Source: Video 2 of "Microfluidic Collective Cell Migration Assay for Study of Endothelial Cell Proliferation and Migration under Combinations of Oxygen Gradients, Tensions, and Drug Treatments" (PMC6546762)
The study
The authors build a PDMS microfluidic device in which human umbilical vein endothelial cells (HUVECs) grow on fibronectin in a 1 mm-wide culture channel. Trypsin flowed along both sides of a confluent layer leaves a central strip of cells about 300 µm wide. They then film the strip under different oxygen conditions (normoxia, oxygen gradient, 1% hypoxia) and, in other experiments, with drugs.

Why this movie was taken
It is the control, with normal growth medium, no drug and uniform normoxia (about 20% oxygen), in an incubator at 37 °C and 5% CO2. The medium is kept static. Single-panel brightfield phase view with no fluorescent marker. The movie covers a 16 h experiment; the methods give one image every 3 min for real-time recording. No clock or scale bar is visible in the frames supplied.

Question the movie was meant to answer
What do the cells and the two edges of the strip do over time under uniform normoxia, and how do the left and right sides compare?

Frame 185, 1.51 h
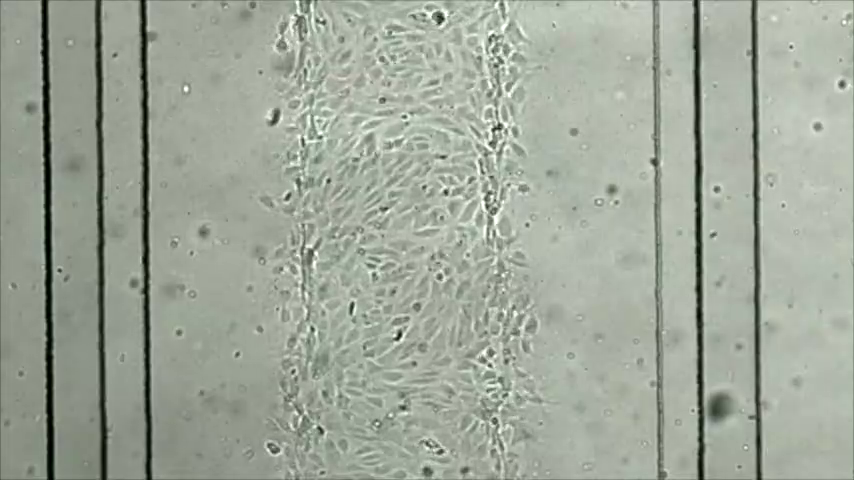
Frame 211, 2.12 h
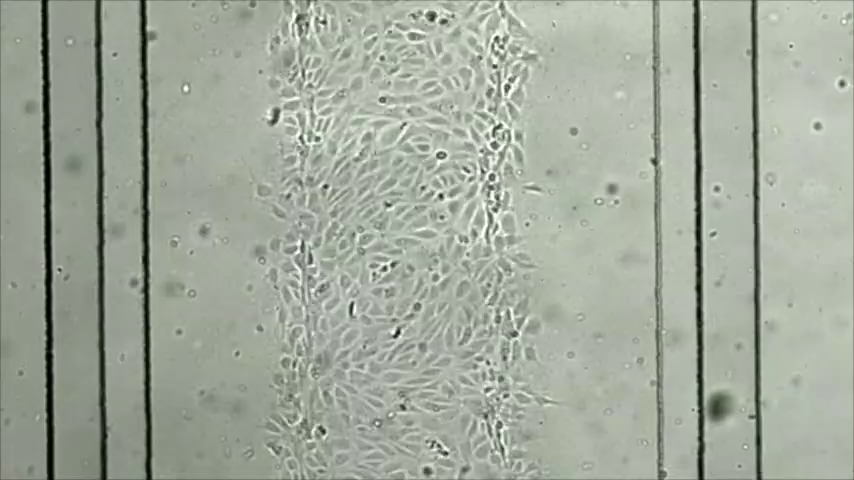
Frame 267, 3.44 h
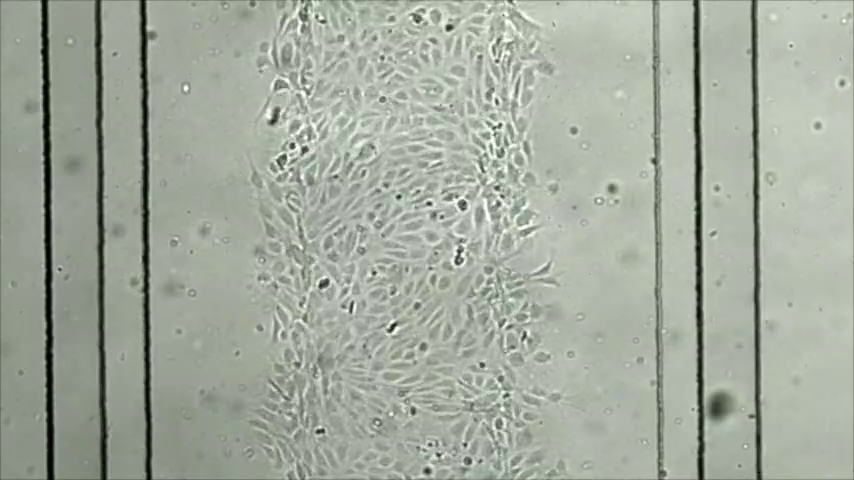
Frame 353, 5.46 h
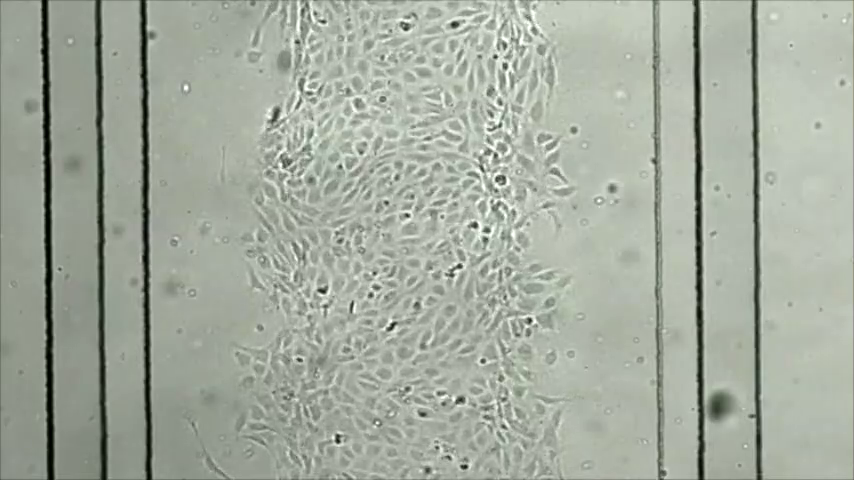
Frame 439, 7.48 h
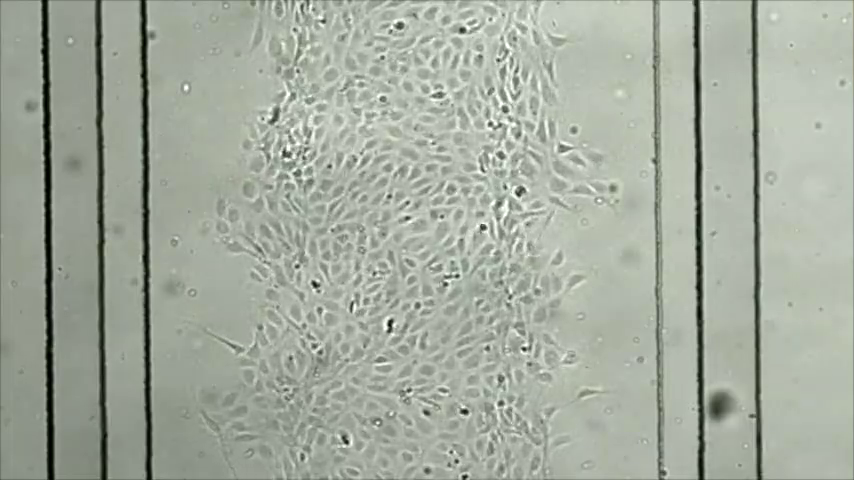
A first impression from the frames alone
A stationary radial aster of cells persists while the sheet remodels around it. Seen: from about 1.5 h, cells in the lower-left core point radially around one dim focus. The pattern is recognisable at 2.1, 2.7, 4.1, 8.3, 9.6, 14.4 and 16.0 h at nearly the same distance from the left wall, although the fronts move and cells divide and die nearby. No note mentions it. Known: sheets of elongated cells behave like nematics with orientation defects, and in some epithelia defects coincide with stress and cell extrusion. Inference: this may be an integer (+1-like) aster pinned to a local adhesive spot, dead material or thickened cell cluster, anchoring part of the core mechanically. An out-of-focus speck above the cells could supply the dark centre, but would not by itself explain radial cell orientation.

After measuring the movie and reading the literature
Cell 'aster' is a half-fan beside a blur
The apparent starburst of blood-vessel cells around one dark spot is a lasting one-sided fan of cells next to an unmoving blur; it never encloses a full turn within 30 pixels of the spot in any of 16 hourly maps, although looser tests sometimes find one.

First, what went against the finding. A full aster must turn the direction field once around its centre. Net charge of +1 within 30 px of the focus occurs in 0 of 16 hourly maps, and concentric loops never give it, although the same code finds it in every synthetic aster. Whether anything pins the sheet cannot be tested without adhesion or 3D labels.

Elongated endothelial cells pack side by side, so a sheet breaks into patches of common direction, with point mismatches between them. The reader's dim focus is real and fixed, at about (322,360) px, including the first 1.5 h, when the stage drifted. It is featureless while cells around it change. The hypoxia movie has a larger blur in its sheet with no aster on it. I infer an out-of-focus speck; Fig 1 draws pillars in the channel, and other device features are not excluded.

The right half of the pattern is a genuine fan, steady for 16 h. On the left, at the margin cut by trypsin, cells lie nearly parallel to the edge early on. Radial order is modest at 2-3 h and 14-15 h and near zero from 4 to 13 h.

At the fan's apex there is a half turn. A net +1/2 lies within 30 px in 4 of 6 or 5 of 6 of the first hours, depending on smoothing, but in only 6 or 7 of 16 overall. Counts as high occur at 2.6-7.4% of 378 other sites in three movies, so this place is somewhat unusual but not unique, and it was picked by eye. With the centre free to slide by 20 px, full-turn loops do appear in some hours, most at 12 and 15 h; brief aster-like moments therefore remain possible.

Persistence is general: director memory has median 0.89 here, 0.91 under the oxygen gradient and 0.90 in hypoxia. Flow at the focus is ordinary, with no inward or outward motion. Dark bodies are no more frequent there. Anchoring and extrusion are unsupported.

The paper measures only fronts, directionality and cell number. Half-integer defects are established in endothelial layers (PMC12518141), and stationary +1/2 defects in myoblast sheets (PMC10019763). What remains new is only one example at one cut margin. The finding is an ordinary orientation mismatch, made to look like an aster by a nearby blur. Interest is low.

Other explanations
1) True +1 aster pinned for 16 h at the blur (first reader). For: sliding-loop charge in the top few percent of sites; R 0.21 at 3 h. Against: 0 of 16 hours with net +1 within 30 px, R near 0 in hours 4-13, left side not radial. 0.04.
2) Intermittent pairing of +1/2 defects near one place, giving brief asters around 0, 3, 8, 12 and 15 h. For: sliding loops; two + defects at (359,361) and (319,368) in hour 12 and (321,356),(325,377) in hour 15. Against: each time accompanied by negative defects nearby; depends on smoothing; post hoc site. 0.15.
3) Adhesive spot, dead material, thickened cells or a device feature under the blur that anchors the sheet. For: optical-flow speed within 10 px is 4.0 px/h against 5.5-5.7 at 20-60 px. Against: 3.8-5.6 px/h at five arbitrary core sites, and a low-texture blur lowers optical flow; radial velocity ~0 out to 30 px. Fig 1 draws micro-pillars in the channel but the text has no mention, and the blur is off the midline (inference). The needed test, 3D and adhesion labels, cannot be run here. 0.06.
4) Defect-linked death or extrusion. Dark bodies within 45 px: 0-4 at the focus, core mean 3.9-4.6, no excess. Debris and dying cells are not separated. 0.02.

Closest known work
PMC10019763 (opened, passages): in C2C12 myoblast monolayers most +1/2 defects self-propel, but some stay stationary because of cell-made matrix, and bilayers form there. Same: a +1/2 defect lingering in a sheet of elongated cells. Different: HUVEC, a free-edged strip, a cut margin, only hours 1-5 clear, no bilayer or matrix tested.
PMC12518141 (opened, passages): +1/2 and -1/2 defects mapped in endothelial layers, over 400 pairs in 40 mm2 before shear flow. Same: half-integer defects are ordinary in resting endothelium. Different: ordering under flow.
PMC9120158 (opened, passages): HUVEC on flat surfaces show local aligned domains. Same cell type and local order; no aster.
PMC10372565 (abstract in search only): imposed +1 defects, fibroblasts. PMC8478414 (abstract only): radial alignment in confined fibroblasts. PMC7612693, integer defects in confined myoblasts (cited), could not be opened.
Left as new: only the single location, at the cut margin of an endothelial strip.

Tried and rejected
Concentric winding and radial order at the blur, checked on synthetic asters: no lasting +1. First sliding-centre comparison sampled the focus more densely than its nulls; replaced by an equal-window null. My earlier reading that the half-charge lasts about 12 h rested on offset-averaged coarse loops; direct defect counts do not support it and I narrowed it to about 1-5 h. Local flow, radial velocity and dark-body count: nothing special. A fan in the oxygen-gradient movie that looked aster-like by eye gave 0 of 16 h of +1. The first control-movie run returned no output and was repeated as a check.

